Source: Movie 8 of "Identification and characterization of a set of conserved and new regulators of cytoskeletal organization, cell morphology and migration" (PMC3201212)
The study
The authors took genes from a genome-wide RNAi morphology screen in Drosophila cells, found their human counterparts, knocked each one down with siRNA in cultured human cells, and examined cell shape, the cytoskeleton and migration.

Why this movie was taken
It belongs to a set of scratch-wound movies, one for control siRNA and one for each of seven selected genes. Here PC3 cells (a human prostate cancer line) were transfected with a pool of four siRNAs against FAM40A, one of two human counterparts of Drosophila CG11526. After 72 h in a 96-well plate, the centre of the cell monolayer was scratched with a micropipette tip and the well was washed. Single-panel phase contrast, 10× objective, no fluorescent markers. The wound gap lies between a cell sheet on the left and one on the right. One image every 30 min for about 16 h (32 frames); no printed clock or scale bar.

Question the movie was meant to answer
How do cells treated with FAM40A siRNA behave at a scratch wound, in their shape, their contact with neighbours and their movement?

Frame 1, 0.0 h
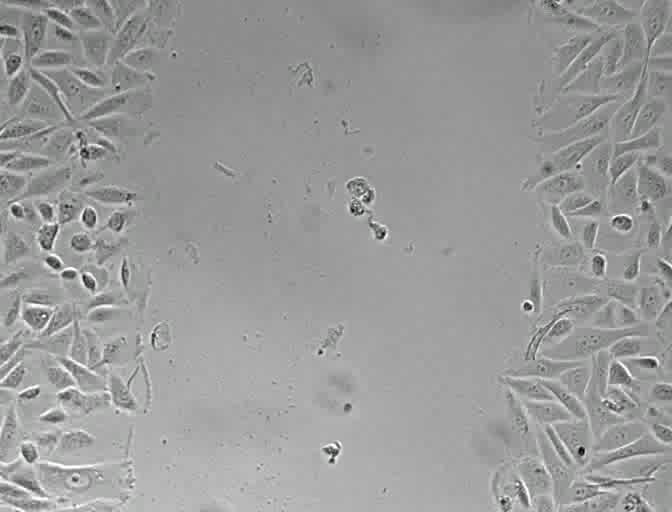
PC3 cells, an epithelial-derived prostate cancer line, are facing a fresh wound with their machinery for crawling. In such wounds generally, losing a neighbour frees an edge: Rac- and Arp2/3-driven actin pushes out a lamellipodium, new integrin adhesions grip the substrate, and myosin II hauls the body and rear forward. Cell-cell adhesion decides whether cells advance as a sheet or break away singly. FAM40A (STRIP1) is a scaffold of the STRIPAK phosphatase-kinase complex, which other work links to actomyosin contractility through MST-family kinases. Knocking it down therefore asks whether protrusion, contraction and neighbour contact stay balanced. This movie alone has no control and does not show how much protein remains.

The gap is still wide and cell-free apart from a few clumps of rounded cells or remnants left by the scratch. Both margins already have cells with broad, thin lamellae ending in phase-visible rims, including a very flat cell low on the left sheet, so protrusion has probably begun or these cells survived spread. Behind them, most cells are spindle-shaped or polygonal and loosely packed, while scattered compact, phase-bright-edged cells are poorly spread; they could be contracted, entering mitosis, or damaged by scratching.

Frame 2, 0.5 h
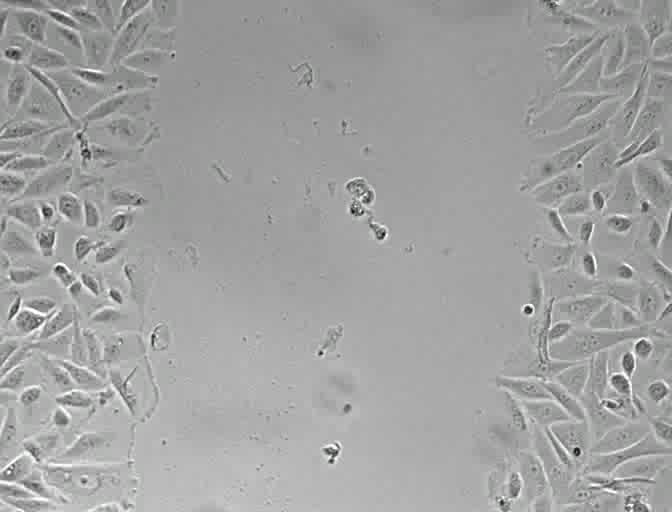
Front-row cells are pushing their membrane forward before moving their bodies. On the lower left margin, a thin lamella has bulged a short way into the gap, and its beaded rim now runs almost unbroken across neighbouring cells, while the nuclei behind have barely advanced. This fits actin polymerisation driving the edge outward, with new adhesions probably not yet carrying enough traction to pull the bodies along. Protrusion is uneven: on the right margin some rims spread only slightly. A curved double ridge lying over the cells there has swung straighter, but it ends abruptly and does not follow any one cell's outline, so it is probably a stiff fibre moved by the cells beneath rather than a contracting cell edge.

Behind the front, the compact cells are the most mobile. Several on the left have shifted, elongated and changed neighbours within half an hour, and some on the right have flattened while others have rounded. This makes scratch damage a less likely explanation for many of them; they look more like live, weakly attached cells moving among or over flatter ones. The gap has hardly narrowed.

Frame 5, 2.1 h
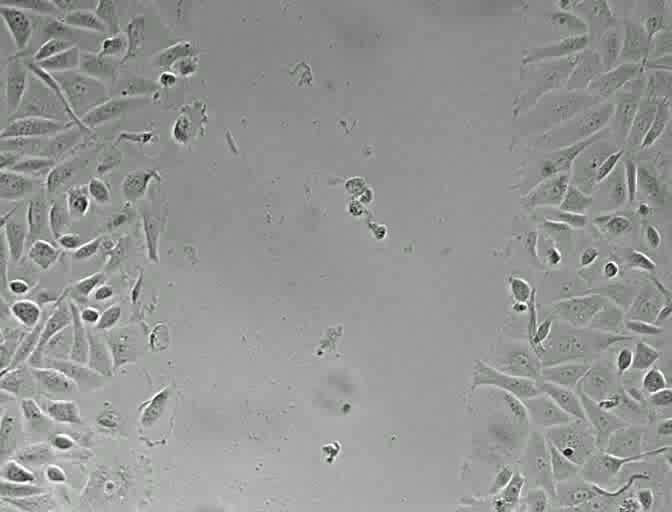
Traction is now catching up with protrusion, and the left front is moving as individuals rather than as a sheet. At the lower left margin, the cell behind the bulging lamella first gathers into a narrow, ridged body, then moves forward and reopens into an oval, while its beaded rim advances less. Adhesions under the lamella are probably now gripping well enough for myosin II to pull the body up. This cell has parted from those behind, so the rim I described as nearly unbroken was probably separate lamellae abutting, not a firmly joined edge.

Higher on that margin, compact cells reach the edge by 1.5 h, then several lie beyond it, one with a broad ruffled lamella. The right front stays closer together, with side-by-side cells creeping forward and a spindle cell low on the margin fanning out its tip. Weak adhesion could explain the scattering, but PC3 cells are often loosely attached anyway, so it cannot be assigned to FAM40A loss.

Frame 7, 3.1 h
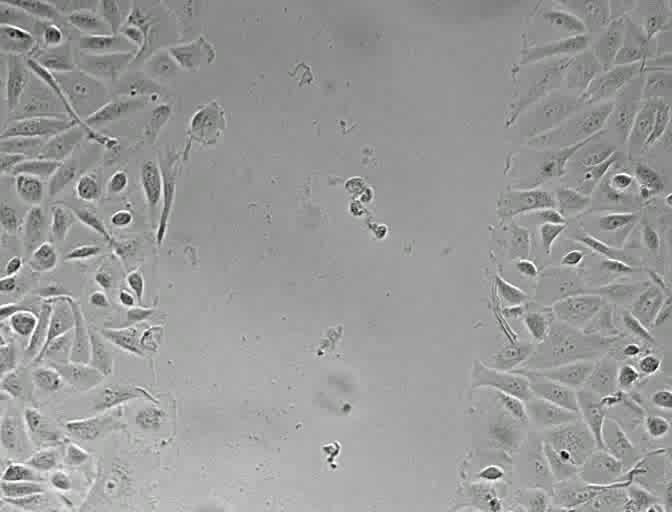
Some front cells are now turning rounded or ruffled bodies into a polarised crawling shape. The leading cell high on the left margin first gathers into a compact body with a spiky rim, then spreads a broad lamella into the gap, which suggests actin assembly has gathered on one side. The thin tail on its sheet side is not clearly its own: a small rod that lay loose ahead of it at 2.1 h is stuck to its rim by 2.6 h and hangs from its rear at 3.1 h, so the cell has probably picked up debris and moved it rearward. Just above it, a compact pair flattens, and one of the two fans out toward the gap; both now lie close to the sheet, so the left front is less scattered than I implied.

Protrusion does not always carry cells forward. Low on the left, a cell flattens behind a rim that barely advances, and another cell moves in behind it. A spindle cell mid-margin lies along the edge rather than facing the gap.

The right front advances mainly at mid-margin, where neighbours spread and carry the stiff ridged fibre with them toward the gap, while the cells above hardly move. Compact cells in both sheets keep changing places, and closure remains slight.

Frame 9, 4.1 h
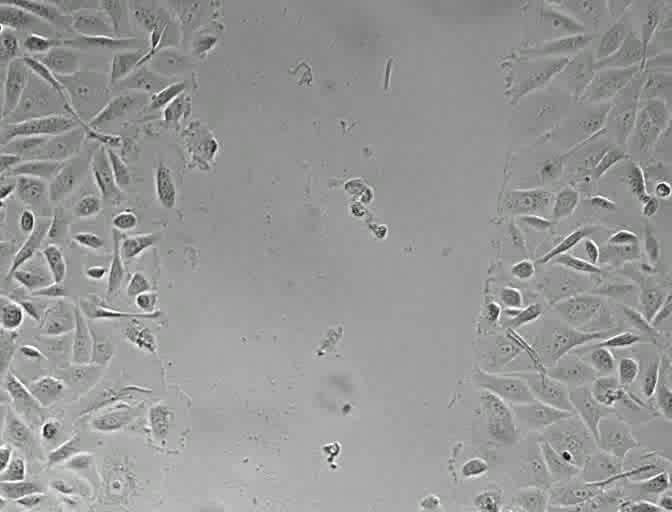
Polarity is forming but not lasting, so cell movement yields little closure. The high-left leader loses its broad front. It turns at 3.6 h with the rod still beside its rear, then slides along the margin with its body bunched at the gap-facing side and ruffles behind. The fanned cell above it also compacts. Actin protrusion is probably being reoriented before adhesions mature enough to stabilise one front.

Low on the left, one cell pushes its rim and nucleus forward together, a modest productive step. A triangular neighbour above had reached a ring-shaped remnant of the scratch just ahead of it by 3.1 h; by 3.6 h the remnant lies on its front, and by 4.1 h the cell has drawn back into a granular, ruffled patch with the remnant on or in it. It has probably gripped the remnant and contracted, so its granularity need not mean injury. A spindle cell beside it stretches toward the gap.

The right margin gains most at its lower end, where a rounded cell and its scalloped lamella advance and another thin rim appears ahead of the flat cells. Compact cells reach the front at mid-margin, but the upper cells mainly stay flat. A granular round cell or fragment now lies in the lower gap; its origin is unclear.

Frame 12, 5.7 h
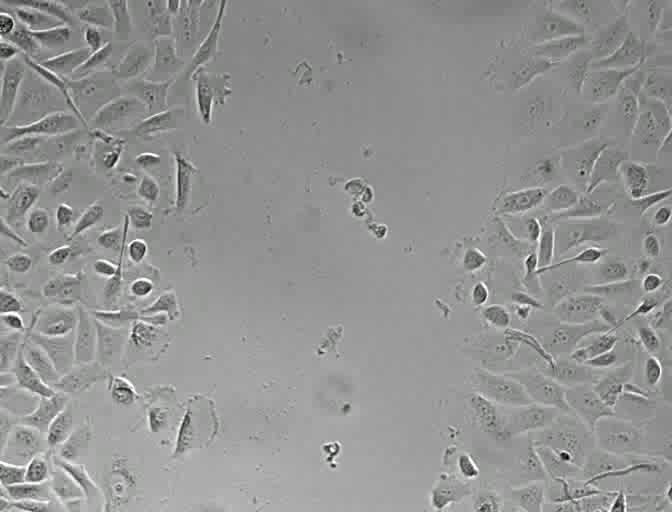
Several left-front cells now hold a stable front-rear axis, broad lamella toward the gap and narrow body set crosswise behind it. The low-left leader narrows by 4.6 h, then keeps this fan shape through 5.7 h as rim and body advance together, so my "not lasting" no longer fits every cell. Two cells higher up adopt a similar form, including the one that had been sliding along the margin. Arp2/3-driven actin in front and myosin II at the rear are probably now working in balance.

This remains individual crawling. The cell behind the low-left leader stretches toward it, then draws its body forward, while another neighbour spreads, rounds up and falls back. The granular patch above grows a thin lamella, making damage less likely.

Compact cells lead the right mid-margin, while a lower cell flattens and rounds again. The granular body near the lower right margin probably spread into a live cell by 4.6 h. Closure remains modest.

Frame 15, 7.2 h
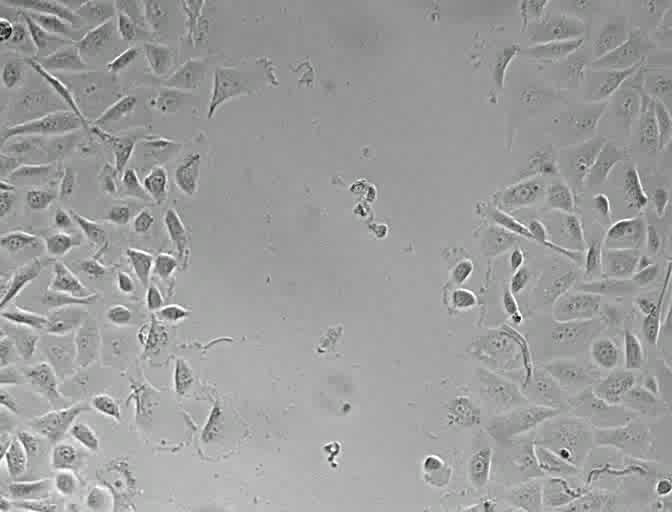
Leading cells are advancing in cycles, stretching, pulling the body up, then repolarising. The low-left leader's narrow, crosswise body relaxes into an oval within a nearly circular lamella by 6.7 h, then narrows again farther forward at 7.2 h. Myosin II probably bunches the rear, while temporary relaxation lets the body follow the actin-driven front. Behind it, a compact cell opens into a very broad lamella until their edges almost meet, while another slides up the margin before turning toward the gap.

The high-left leader protrudes fastest: its front reaches well into the gap while its tail lags, stretching it into a triangle. Its lower neighbour fans out but rounds again with little gain.

On the right, an upper cell adopts the crosswise shape, ending that region's apparent stasis, and a lower cell moves forward alone within a rounded lamella. The left granular cell loses its lamella and looks vesiculated; injury is plausible, but the remnant it gathered could also give this look. A slender strand now lies just gapward of it where none lay at 6.7 h, with no visible cell attachment, so it probably settled from the medium. About a quarter of the gap has been covered.

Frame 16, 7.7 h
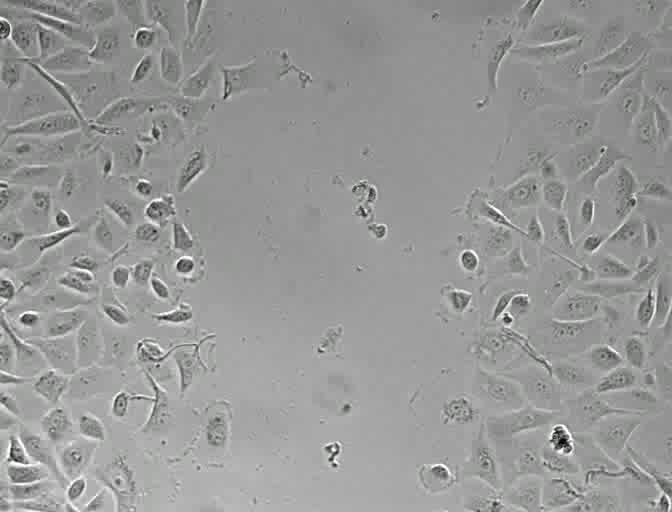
Leaders are now out of step, one releasing its rear while another gives up ground in front. The high-left leader draws its lagging tail in behind a short, straight rear edge as its rim moves farther into the gap and meets a small remnant lying there, whose outline changes as the two touch. Its rear adhesions have probably let go, completing the stretch seen at 7.2 h. The low-left leader instead loses most of its circular lamella: its rim pulls back to a narrow band while its body reopens into an oval, so this relaxation brings little net advance.

Behind it, the broadly spread cell gathers its body into a crosswise bow with a thin straight link to a compact neighbour: a cell contact, a trailing process, or the bar-like fragment that lay on its back at 6.7 h. The vesiculated cell compacts and now touches one end of the strand, whose other end lies over its gapward neighbour, so both cells have probably caught settled debris.

On the right, the lower granular cell extends a very broad lamella. A dark, blebbed body appears within the sheet, either a dying cell or settled debris.

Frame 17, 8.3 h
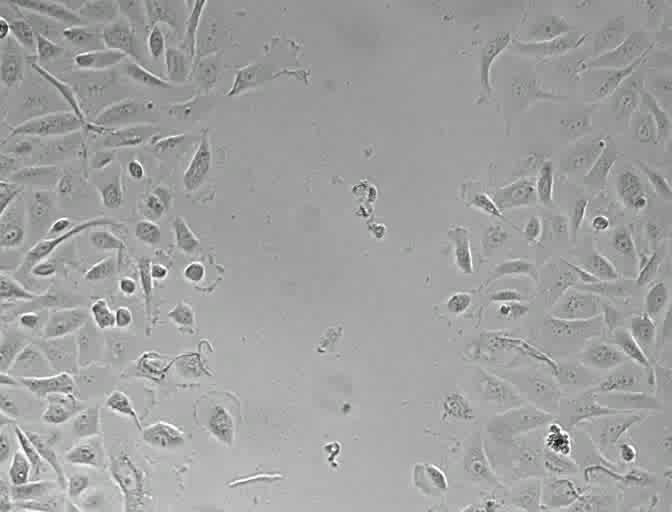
Front cells are rebuilding or redirecting lamellae more than they are gaining ground. The low-left leader re-extends a broad, rounded lamella around its upper and gap-facing sides while its body tapers behind, so its withdrawal at 7.7 h was a brief reset, probably a renewed burst of actin assembly. The high-left leader widens its ruffled front sideways with little forward gain and draws its body up into it; the thin line ahead of it is mostly the remnant, now stretched out and attached to its front. Higher than the low-left leader, a compact cell at the margin throws out a crescent lamella while its body stays round, showing that protrusion can begin without full spreading.

The bowed cell slides down the margin into a half-moon. Its compact neighbour now points a thin process toward it, so the link moved with that neighbour and may be its own process or a fragment it carries. The gapward neighbour of the vesiculated cell flattens beneath an almost unchanged strand, so the strand lies on these cells rather than forming part of them.

On the right, the granular cell's broad lamella disappears, while a rounded mid-margin cell elongates along the edge.

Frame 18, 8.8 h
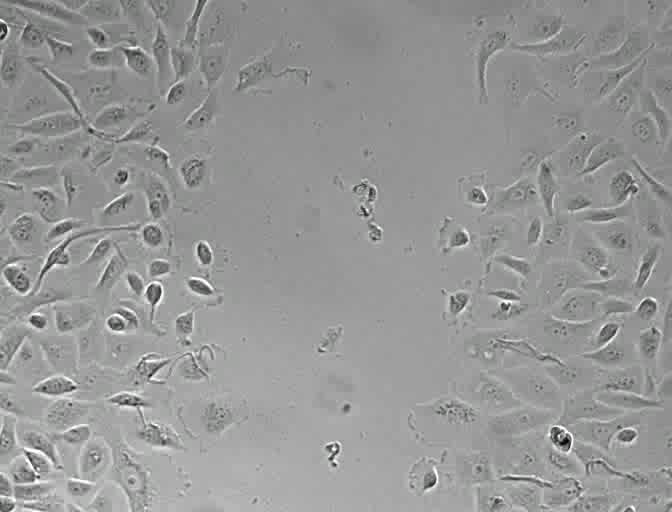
The low-left leader is spreading without advancing. Its oval body flattens, and its lamella now reaches well behind the nucleus as well as toward the gap, probably because contractile tension has dropped and actin is pushing out on several sides. The half-moon cell behind it flattens and turns granular, but stays joined by a thin process to its now spindle-shaped neighbour.

Higher up, compact cells change form: the round cell with the crescent lamella becomes lens-shaped, keeping a small ruffle, and the triangular cell above probably shifts gapward and bunches into an oval. The number of nearby cells looks unchanged, so I do not read them as daughters. The high-left leader draws in its rear corner, but its front, still tied to the remnant, gains nothing.

The right mid-margin is better oriented: three compact cells carry ragged lamellae toward the gap. Below them, the granular cell regrows its broad lamella, so the earlier loss was temporary. The strand by the vesiculated cell has bent and looks branched over two cells, so the cells are probably pulling on debris they have caught.

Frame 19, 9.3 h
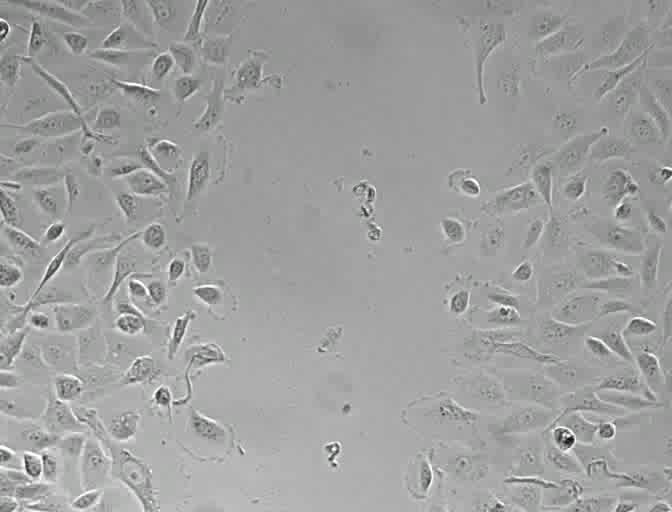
Several left-front cells are repolarising toward the gap, while established leaders gain little. The lens-shaped cell's small ruffle opens into a broad crescent lamella as its body becomes a wedge. Higher up, an oval edge cell stretches along the margin with a wide lamella ahead and a thin tail, probably reflecting actin-driven spreading balanced by rear contraction. The low-left leader also regains polarity: its body narrows and its lamella shifts toward the lower gap, without clear nuclear advance. The high-left leader instead bunches and pulls the attached remnant back against itself. The remnant had lain still for over 7 h, so its retreat shows that the cell's front can grip and exert real inward force while the cell itself gains nothing.

The thin process behind the low-left leader no longer joins the two cells, so any link was temporary. The vesiculated cell has probably been left behind as a textured oval: it is its gapward neighbour that now has a curved front and holds the strand, which hangs as one cord down to a compact cell. The strand has changed hands and shape, as caught debris would.

On the right, the upper two compact cells edge forward with smoother outlines; the granular cell keeps its lamella.

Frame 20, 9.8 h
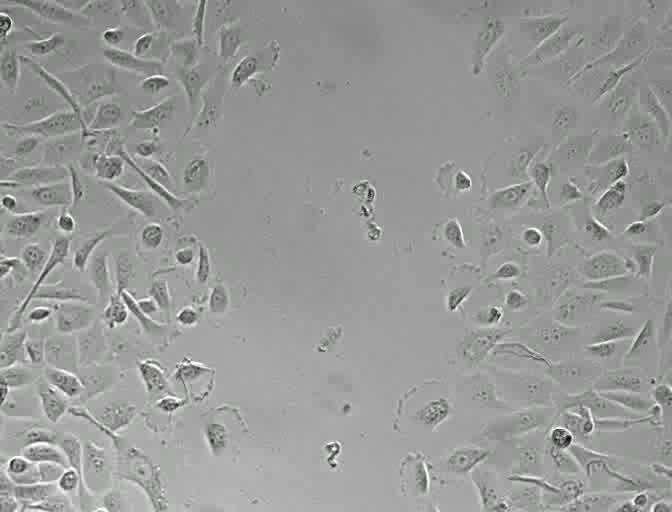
Several front cells are converting protrusion into body movement, but front polarity still turns over quickly. On the right, the granular cell pulls its nucleus forward into its broad lamella while the rim advances only slightly, so adhesions beneath it probably now bear myosin-driven traction. On the left, the former wedge-shaped cell likewise brings its body gapward, flattening into an oval as its crescent lamella narrows.

The low-left leader redirects its lamella from the lower to the upper gap and narrows its body crosswise against a straight rear edge, a change of steering with only a small advance. The oval cell higher up loses its wide lamella, so its polarity was brief, while the high-left leader, the remnant still at its side, sends out a ruffled front again without moving its body.

The cell holding the strand opens a lamella toward the gap, and the compact cell at the cord's other end fans out away from it. The cord has shortened and straightened, so the two cells may be pulling against each other through it, but a strand that began loose in the gap is more likely trapped debris than a cellular bridge.

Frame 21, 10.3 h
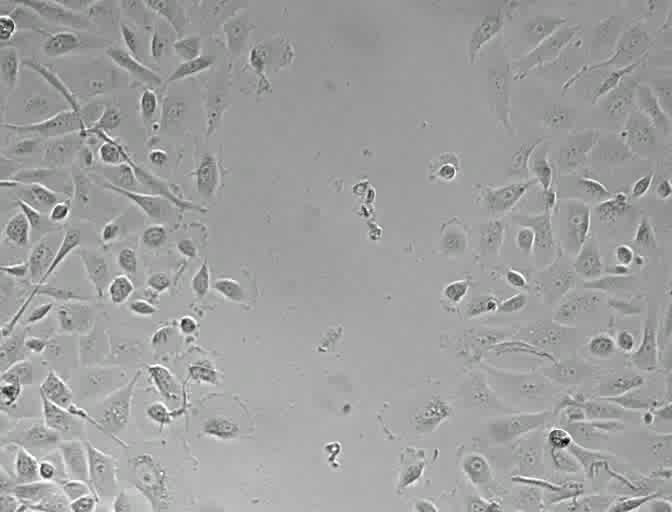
Traction is now pulling several bodies into ground their lamellae had already covered. The high-left leader moves body and ruffled front gapward together, so the front re-extended at 9.8 h is now productive; the knotted trailing piece below it is the remnant it drags, not a tail. The former wedge-shaped cell turns its long axis toward the gap and advances behind a fresh lamella. On the right, the uppermost compact leader moves into the space its lamella held, then sits rounded within a thin ring.

The low-left leader keeps steering up the margin. Its body has swung about a quarter turn, lying crosswise beneath a broad arched lamella, which suggests that actin assembly relocated first and myosin-driven rear contraction followed.

Other cells protrude without moving: the right granular cell's rim shows as a shorter arc slightly farther out, with no nuclear advance, and the cell below it becomes angular and ragged. The cell holding the strand and the cell at the cord's other end withdraw their fans. The cord stays attached but now looks longer and bent, so it is not under steady tension. About a third of the starting gap has been covered.

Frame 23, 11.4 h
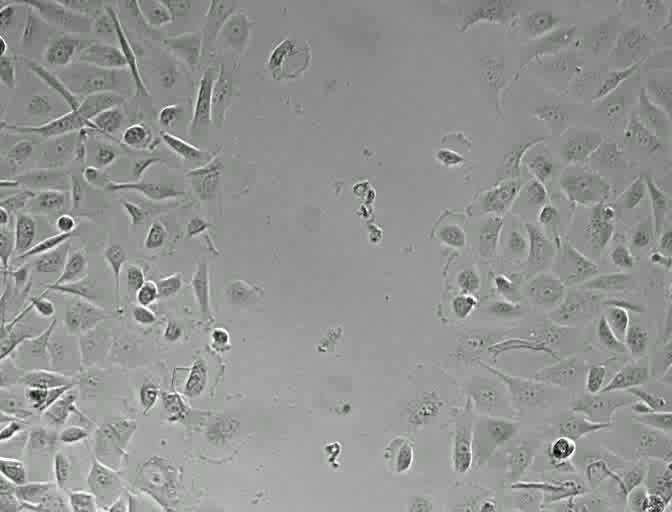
Leaders are bunching back into the crosswise-body, broad-lamella form, but several steer along the margin. The high-left leader, still carrying the remnant beside its body at 10.8 h, moves forward into a curved bow behind a nearly circular lamella, probably as myosin II gathers its rear while actin drives the front. On the right, the lower, ragged cell rounds, then adopts the same fan shape facing the gap, so it was repolarising rather than failing. The uppermost right leader instead raises its lamella along the margin.

The low-left leader stalls: its arched lamella collapses, its body flattens, and a rim reappears on the opposite, lower side, probably as actin assembly relocates without traction. The right granular cell flattens in a regrown lamella with slight nuclear advance.

Above the strand, a compact left-edge cell pushes out small round blebs at 10.8 and 11.4 h while moving gapward, probably where cortical contraction outruns membrane attachment. The cord folds over a middle cell, then stands sharply kinked beside the cell that holds it, which regrows a lamella. Such sharp bends fit stiff debris dragged by live cells.

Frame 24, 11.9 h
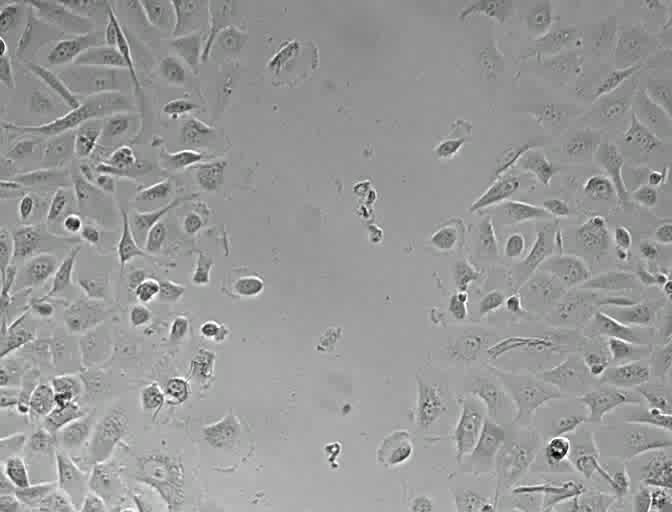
Several leaders are contracting or repolarising, with body movement and protrusion again out of step. The former wedge-shaped cell goes from thin and flat to a compact, bright-edged oval slightly farther into the gap, leaving a faint rim behind, probably as myosin II tension overtakes spreading. The mid-margin right leader likewise shifts its body to its gap-facing rim. The high-left leader widens its lamella gapward while its bowed body stays put.

The low-left leader ends its stall: its body gathers behind a straight rear edge and its lamella settles toward the lower gap, without clear advance. On the right, the uppermost leader follows its lamella up the margin, while the granular cell narrows and loses its gapward lamella.

Higher on the left, an edge cell rounds and fans toward the gap; the strip beside it now stands alone and matches the length of the loose rod seen near this margin earlier, so it is more likely debris than a shed tail. The compact left-edge cell is still blebbing, now at its gapward side. The cell holding the strand loses its lamella again, and its rounded partner lies beside the kinked cord.

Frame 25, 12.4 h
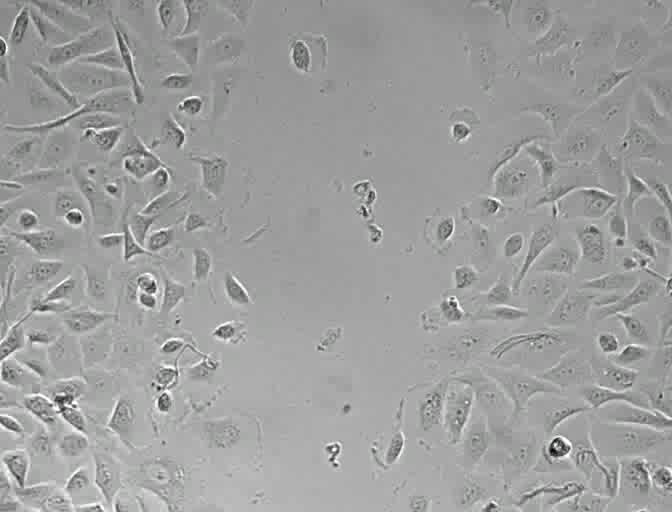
The high-left leader is making a productive step: its body moves gapward into the space behind its rim and straightens crosswise, so myosin-driven traction is probably pulling the body onto ground its lamella already held. Lower down, the compact, blebbing left-edge cell likewise elongates and shifts gapward behind a ragged front, so blebbing has not stopped it crawling. The former wedge-shaped cell does the opposite, losing its rim, turning into an oblique spindle and slipping back slightly, while the low-left leader loses its straight rear edge and flattens without advancing.

On the right, the granular cell has regrown a broad lamella, and its beaded rim probably now touches the rear of the lowest front cell, giving that cell the look of a long trailing process. The lowest cell itself narrows crosswise with a small lower front and edges forward. The uppermost leader rounds as it continues up the margin.

A compact cell behind the left front now abuts its bright neighbour; it was already visible apart at 11.9 h, so this looks like contact rather than division. The isolated strip has shifted gapward and tilted, so it is loose. The cord now arches between cells that have moved beneath it, again as carried debris would.

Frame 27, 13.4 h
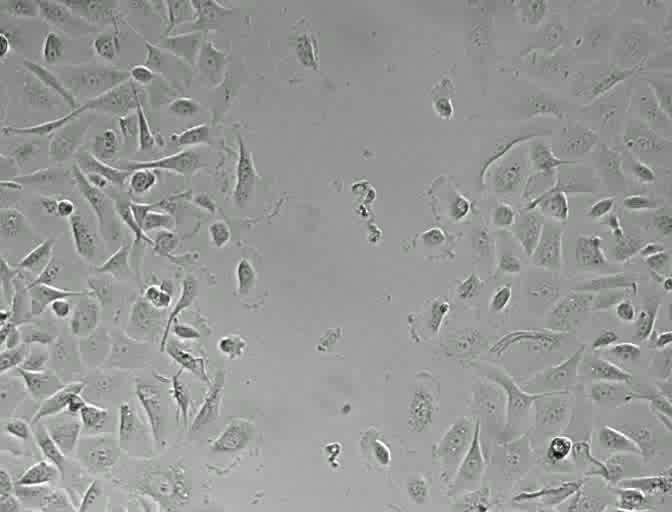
Front cells are repolarising and some are crossing into open ground, though direction still differs between neighbours. On the right, the granular cell's broad rim bows farther out at 12.9 h and is lost by 13.4 h, another protrusion that its nucleus hardly follows. The lowest cell beside it, no longer touched by that rim, sits slightly farther into the gap as a compact fan. Higher on that margin, a compact cell opens a broad lamella and moves up beside the mid-margin leader, while the uppermost leader keeps climbing and edges gapward.

On the left, the upper edge cell gains most, stretching crosswise and crossing into open substrate. The former wedge-shaped cell regains a gapward rim, the low-left leader gathers its body as its wide lamella shrinks, and the compact edge cell keeps putting out blebs. The high-left leader instead rounds within a ring, then shows its lamella on the sheet side, suggesting polarity reversal.

Within the right sheet, two rounded cells appear side by side, then elongate apart, possibly daughters, although no mitosis was captured. The kinked cord persists among newly spindle-shaped cells that now carry it.

